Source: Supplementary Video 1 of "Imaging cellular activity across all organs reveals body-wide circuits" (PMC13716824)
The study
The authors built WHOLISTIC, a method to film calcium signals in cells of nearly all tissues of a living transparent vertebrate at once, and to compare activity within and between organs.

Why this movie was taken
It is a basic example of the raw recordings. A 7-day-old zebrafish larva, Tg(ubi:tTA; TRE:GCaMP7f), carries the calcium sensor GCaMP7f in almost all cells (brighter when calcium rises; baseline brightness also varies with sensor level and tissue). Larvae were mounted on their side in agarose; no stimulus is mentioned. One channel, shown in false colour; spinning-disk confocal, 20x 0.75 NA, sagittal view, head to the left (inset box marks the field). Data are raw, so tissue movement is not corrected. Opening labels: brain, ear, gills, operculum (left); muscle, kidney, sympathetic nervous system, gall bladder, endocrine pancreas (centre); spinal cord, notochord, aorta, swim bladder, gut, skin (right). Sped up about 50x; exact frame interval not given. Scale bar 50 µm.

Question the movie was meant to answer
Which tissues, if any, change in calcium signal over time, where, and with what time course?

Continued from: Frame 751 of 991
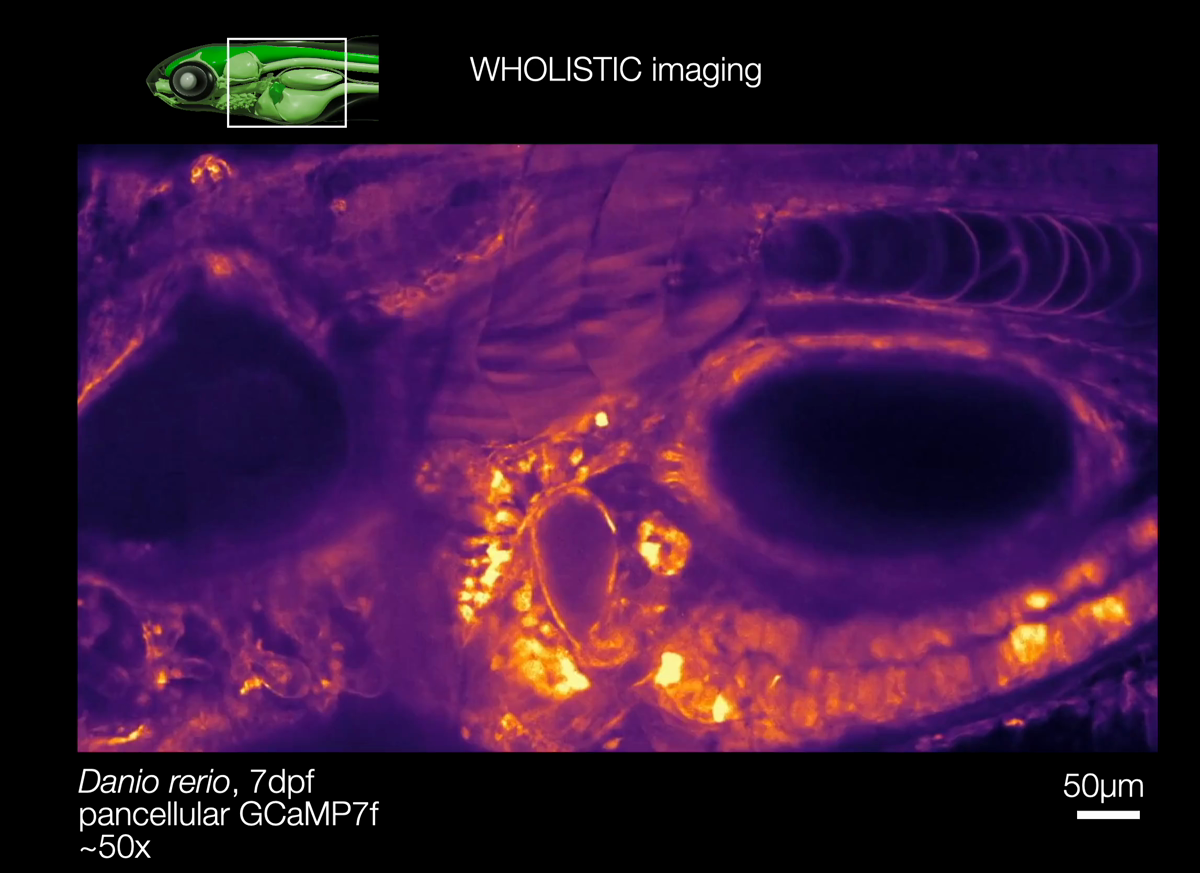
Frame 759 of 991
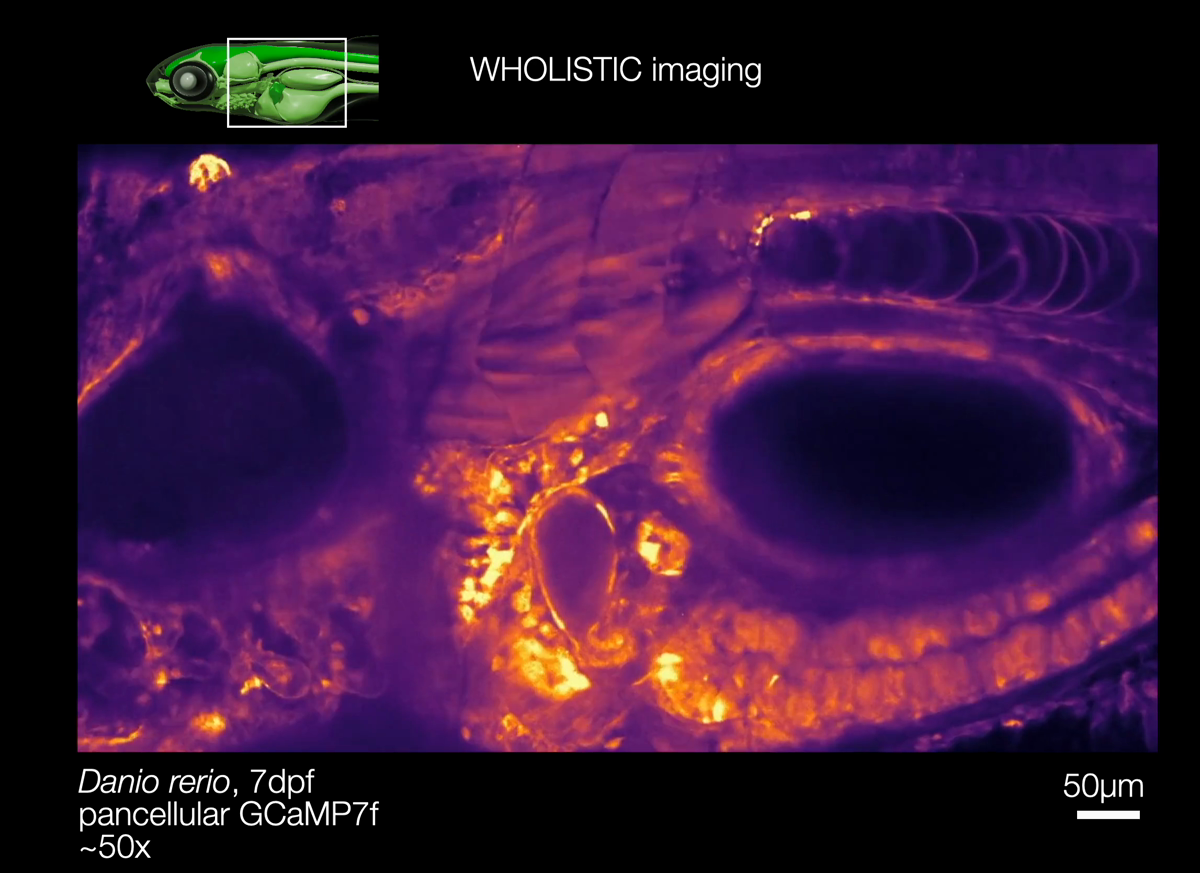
Trunk muscle fires a much stronger burst than the recent weak ones. Fibres brighten across every segment in view and are nearly back to resting calcium at the next step, while segment boundaries hardly move. Small cells and streaks in the spinal cord above the notochord brighten and fade with the fibres, again fitting neurons of the motor command.

The cells around the notochord's front tip are brightest once muscle has relaxed. Another repeat makes a slower response, perhaps to bending or strain, more convincing.

Granular tissue at the kidney label brightens as the fibres quieten, and the sympathetic row begins to fill in along the muscle border, apparently sooner than after the weak bouts. That suggests effort shortens the delay, though recruitment is only starting, and the two tissues may be separate groups. The islet shows no clear response yet.

A compact cell cluster at the dorsal head surface also brightens after the burst; it could be skin or a lateral-line organ sensing movement. The posterior gut flares subside, the lower-wall group last, continuing a decline that began before the muscle signal peaked.

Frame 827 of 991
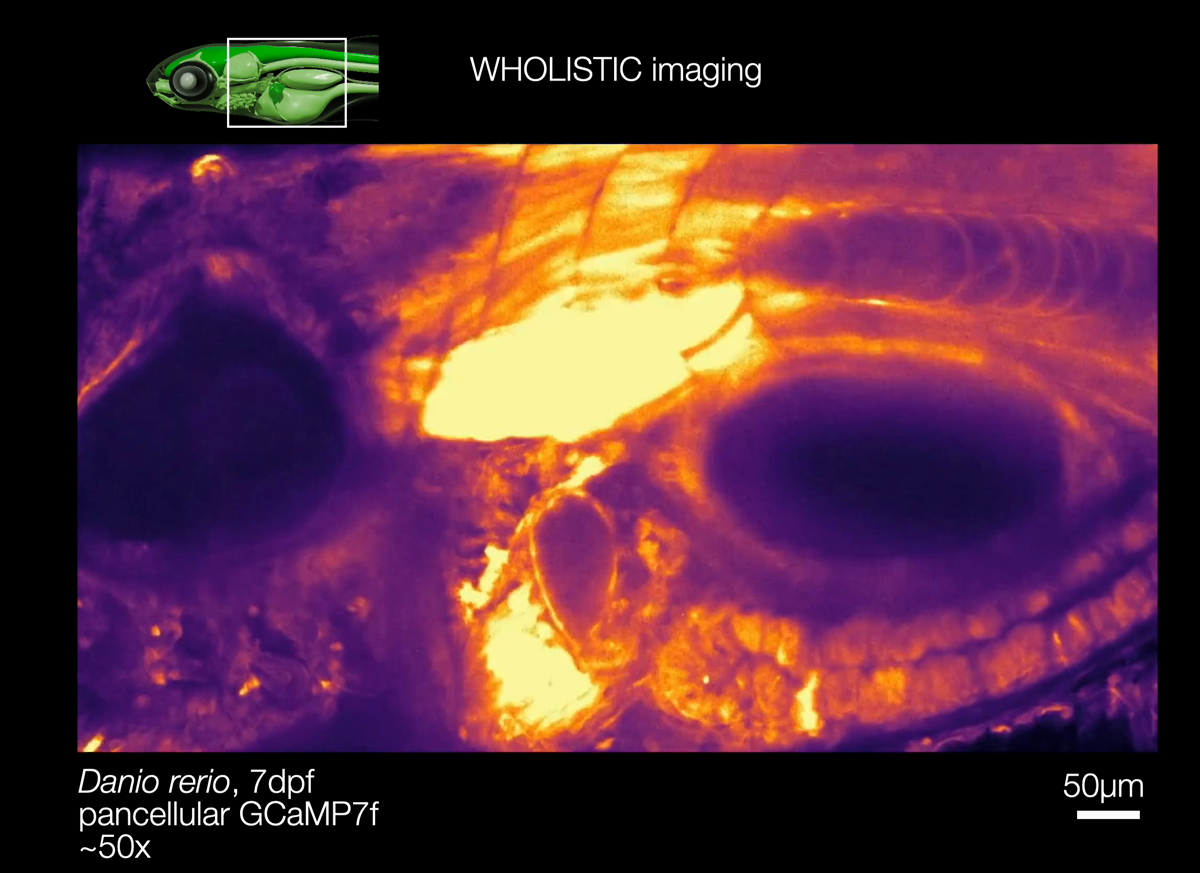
Trunk muscle now fires by far the strongest burst of the movie, after a run of at least four weaker one-image bouts that grew frequent once the previous effort ended. Fibres brighten in every segment in view, and a ventral block above the gall bladder saturates while dorsal fibres keep visible detail, so recruitment, fibre type or sensor level must differ between them. The larva is probably making a vigorous swim or escape attempt. Haze over notochord and swim bladder is scattered muscle light, and the glare hides any new sympathetic response.

Before this, the sympathetic row filled in quickly, held, then partly faded, while the lower group kept slowly brightening; repeated bouts may have renewed both. The islet dimmed steadily and has not rebounded, but its decline began before the row rose, so inhibition is at most part of the cause. The notochord-border cells stayed active, rising again with several bouts, which fits a response to repeated movement. Granular tissue at the kidney label rose early and faded while the row was still bright.

Tissue beside and below the gall bladder becomes intensely bright with the strongest burst. Liver calcium release is possible, but ventral muscle firing or shifting into the section could explain it. Facing posterior gut walls flare once in between, anterior groups flare repeatedly, and a spot at the anterior–posterior junction lights up shortly before the last burst.

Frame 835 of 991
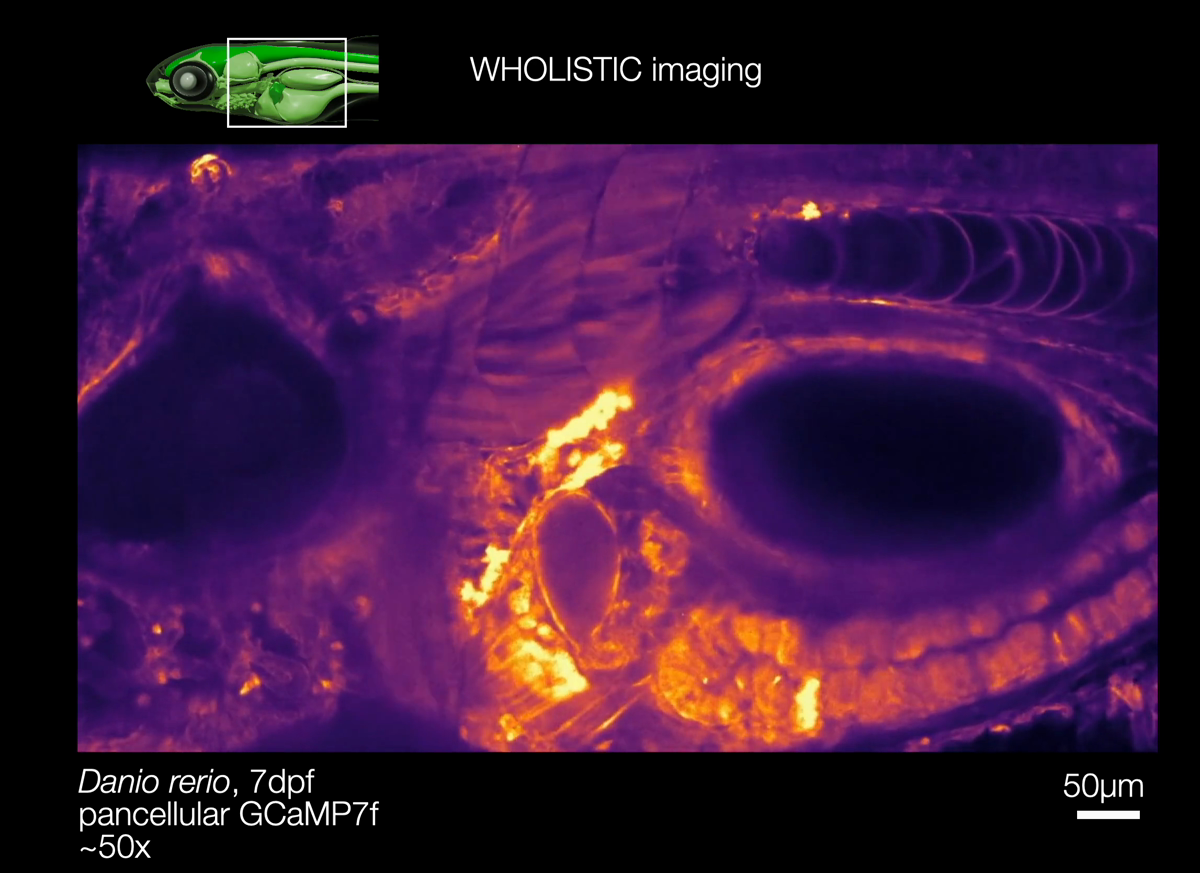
The sympathetic neurons are strongly active as soon as the muscle glare clears. Their row forms an almost continuous bright band, the group beside the gall bladder is bright too, and both hold while trunk muscle stays near resting calcium. After the strongest effort there is no long delay, as after the first bout. This supports effort shortening the delay, although the row was already partly active and glare hid its onset.

Tissue beside and below the gall bladder loses its flare along with muscle, and oblique fibres appear beneath it. Ventral muscle or movement therefore probably caused the flare. Separate cells there remain bright, but they were about as bright before the burst, so they give no evidence of a slower liver response.

At the notochord's dorsal border, one spot becomes intensely bright after muscle relaxes and stays so, another repeat of the slow response. The spot at the gut junction also persists, outlasting the contraction, which favours a local calcium rise. The islet has not clearly rebounded.

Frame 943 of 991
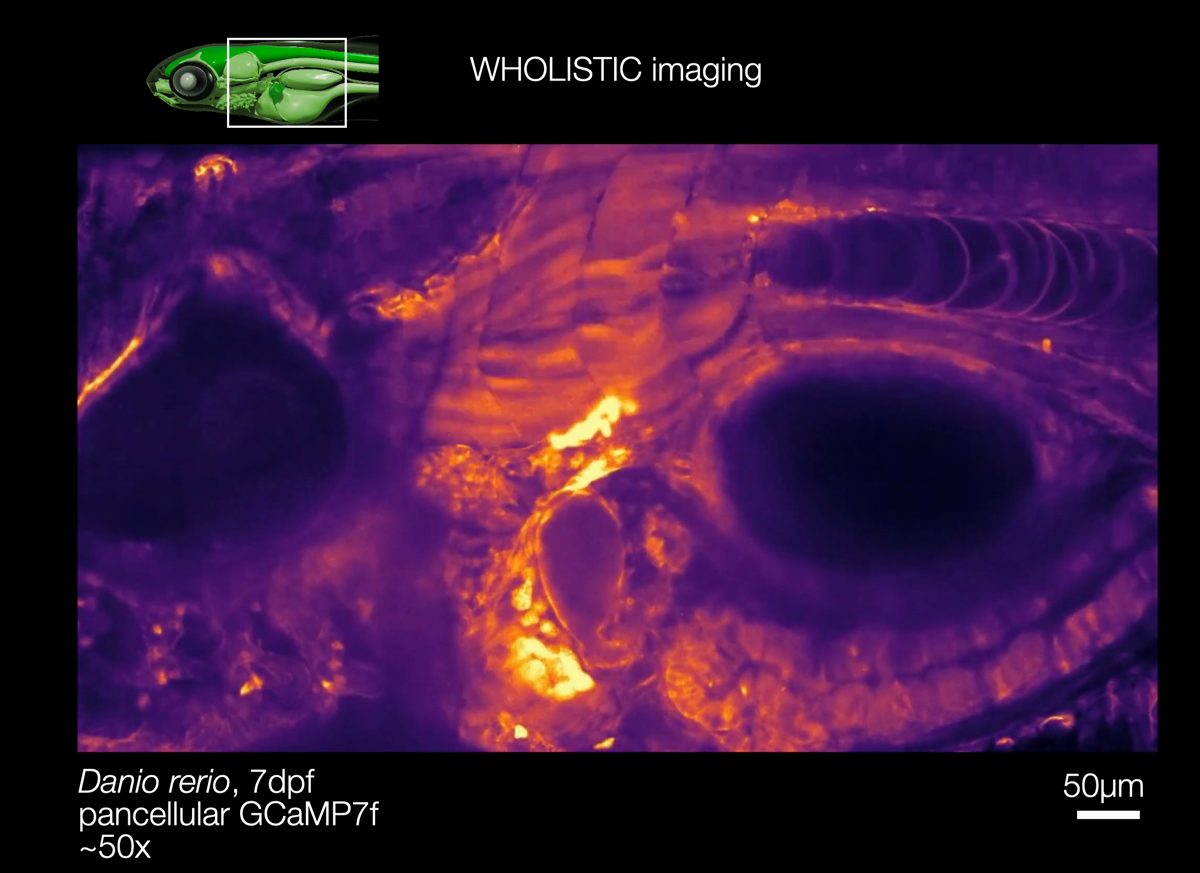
The sympathetic neurons now sustain their longest response: the row stays almost continuously bright throughout, thinning only at its head end. Trunk muscle does not rest meanwhile but fires about eight separate bursts, each lasting a recorded image or so, two of them strong. Repeated effort therefore probably renews the arousal. Between bursts, muscle signal creeps up, most clearly later on. That residue could be incomplete relaxation, or tissue at a new depth, since the swim bladder outline and segment boundaries also shift.

The islet dims steadily and shows no rebound while the row stays active, in keeping with sympathetic restraint, but the same shift could dim it.

At the notochord, the intense spot fades before cells around the front tip light up; these brighten at the start of a muscle burst and rise again with several others, so the border response keeps following movement.

The gut-junction flare subsides, and a separate group at the front of the anterior gut flares for a long stretch and fades. Later, single posterior cells or small groups flare without partners in the facing wall, again local signalling. Bright cells in the column on the head side of the gall bladder, probably kidney, fade gradually; they were already bright before the strongest burst. Granular tissue at the kidney label brightens slowly instead. The later gut-wide dimming is less certain, given the shift.

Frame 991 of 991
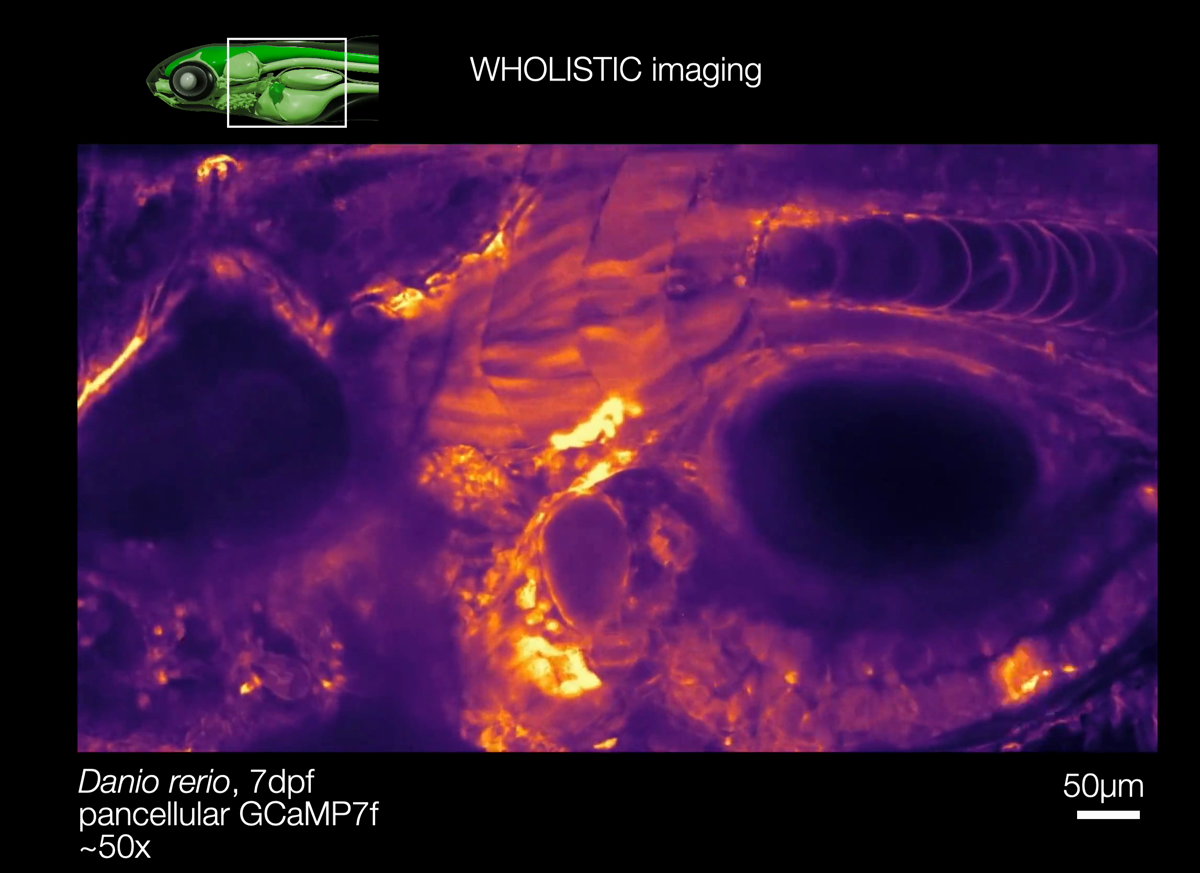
Trunk muscle keeps firing to the end: several weak bouts are followed, at the second-last recorded image, by a strong burst across every segment, about as large as the first of the movie. The sympathetic neurons stay bright in their row and the group below throughout. Arousal, if that is what this is, persists alongside repeated effort, so its own duration cannot be read here, and its end is not recorded.

After the strong burst muscle falls at once, but to a resting level that has climbed during this stretch. Calcium may clear incompletely between closely spaced bouts, or the tissue may lie at a new depth, because the swim bladder and gall bladder outlines keep shifting. Granular tissue at the kidney label brightens further while islet and gut dim; the shift could contribute to all three. Cells on the notochord's dorsal border rise with several bouts and fade afterwards, repeating their slow response. The islet shows no clear rebound.

Two anterior gut sites flare briefly. In the posterior gut, a small spot in the wall away from the swim bladder appears before the strong burst, and an intense group lights up there in the last image while most neighbours stay dim. This is probably a local epithelial calcium rise without an obvious partner in the facing wall, but it follows the contraction directly and its decay is not recorded.

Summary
Most tissues of this larva carry GCaMP7f, and they use calcium on different timescales. Trunk muscle worked in brief bursts lasting about one recorded image (one image per four file frames): frames 295, 451, 543, 615, 711 and 755, then far more often, with four weak bouts at 775–819, the strongest at 827 and about a dozen more up to a strong one at 987. These were probably swim attempts, after which SERCA refills the stores. Sympathetic cells brightened with the first burst, several images after those at 451 and 543, not after 615 or 711, soon after 755, and stayed bright from 827 to the end while bursts recurred. Cells bordering the front of the notochord responded to most bursts and outlasted them. Islet cells dimmed during several sympathetic episodes and rebounded after some, but fell from about 680 to the end. Gut epithelium flared in local groups, often in facing walls, mostly without muscle activity; single gall bladder cells also flared. Granular tissue at the kidney label rose and fell slowly. The image was held until shortly before 287. Tissue shifted progressively from about 800, so the rising muscle baseline and dimming islet and gut may partly reflect a new depth.

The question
Partly answered. Muscle, sympathetic cells, notochord-border cells and gut epithelium clearly change, because their signals rise while nearby boundaries stay nearly in place. Muscle is fast (one image); sympathetic signal is slow and prolonged (295–447, 487–530, 559–600, 763–991); notochord-border signal outlasts muscle by several images (451, 543, 711, 755); gut flares are local and usually last one or two images (331–343, 447, 651–751). Islet, gall bladder and kidney-label changes are likely (383–415, 459–523; 751; 691–731, 755–807), and small spinal cord cells brighten with some bursts (711, 755). Liver and gill remain uncertain. Brain brightens only with muscle bursts, so scattered light may explain it. Exact durations, wave directions and causes cannot be given: the frame interval is not stated (about 3–8 s per image if the file plays at 24–60 frames per second), motion is uncorrected, sensor level varies, and this is one fish in one section.

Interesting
Facing groups of gut cells flare together across the lumen (331–343, 447, 651–751). A luminal trigger or a ring of coupled cells could explain this. I am fairly confident of the calcium rises, but not of the trigger. Germ-free larvae, gap-junction or purinergic blockers, and volumetric imaging would test it.

Notochord-border cells outlast muscle bursts, often brightest once fibres relax (543–563, 711–723). They may sense bending or strain. Cord neurons that contact cerebrospinal fluid do respond to bending, through Pkd2l1, but their calcium signals decayed in about 1 s (PMC4786674), probably too fast for a signal spanning several images unless they keep firing; sheath or floor plate cells are alternatives. Cell-type-specific sensors, passive bending of paralysed larvae and *pkd2l1* mutants would help.

Islet cells dim as sympathetic cells rise, sometimes rebounding later (403, 539). Adrenaline reversibly silences mouse beta cells (PMC9640998), so catecholamines could restrain them. Confidence is low: one dip began before the main sympathetic rise (459), the long final decline began without one (680), and focus shifts contribute. A motion reference, beta- and alpha-cell reporters, and sympathetic ablation or alpha-2 adrenergic blockade would test it.

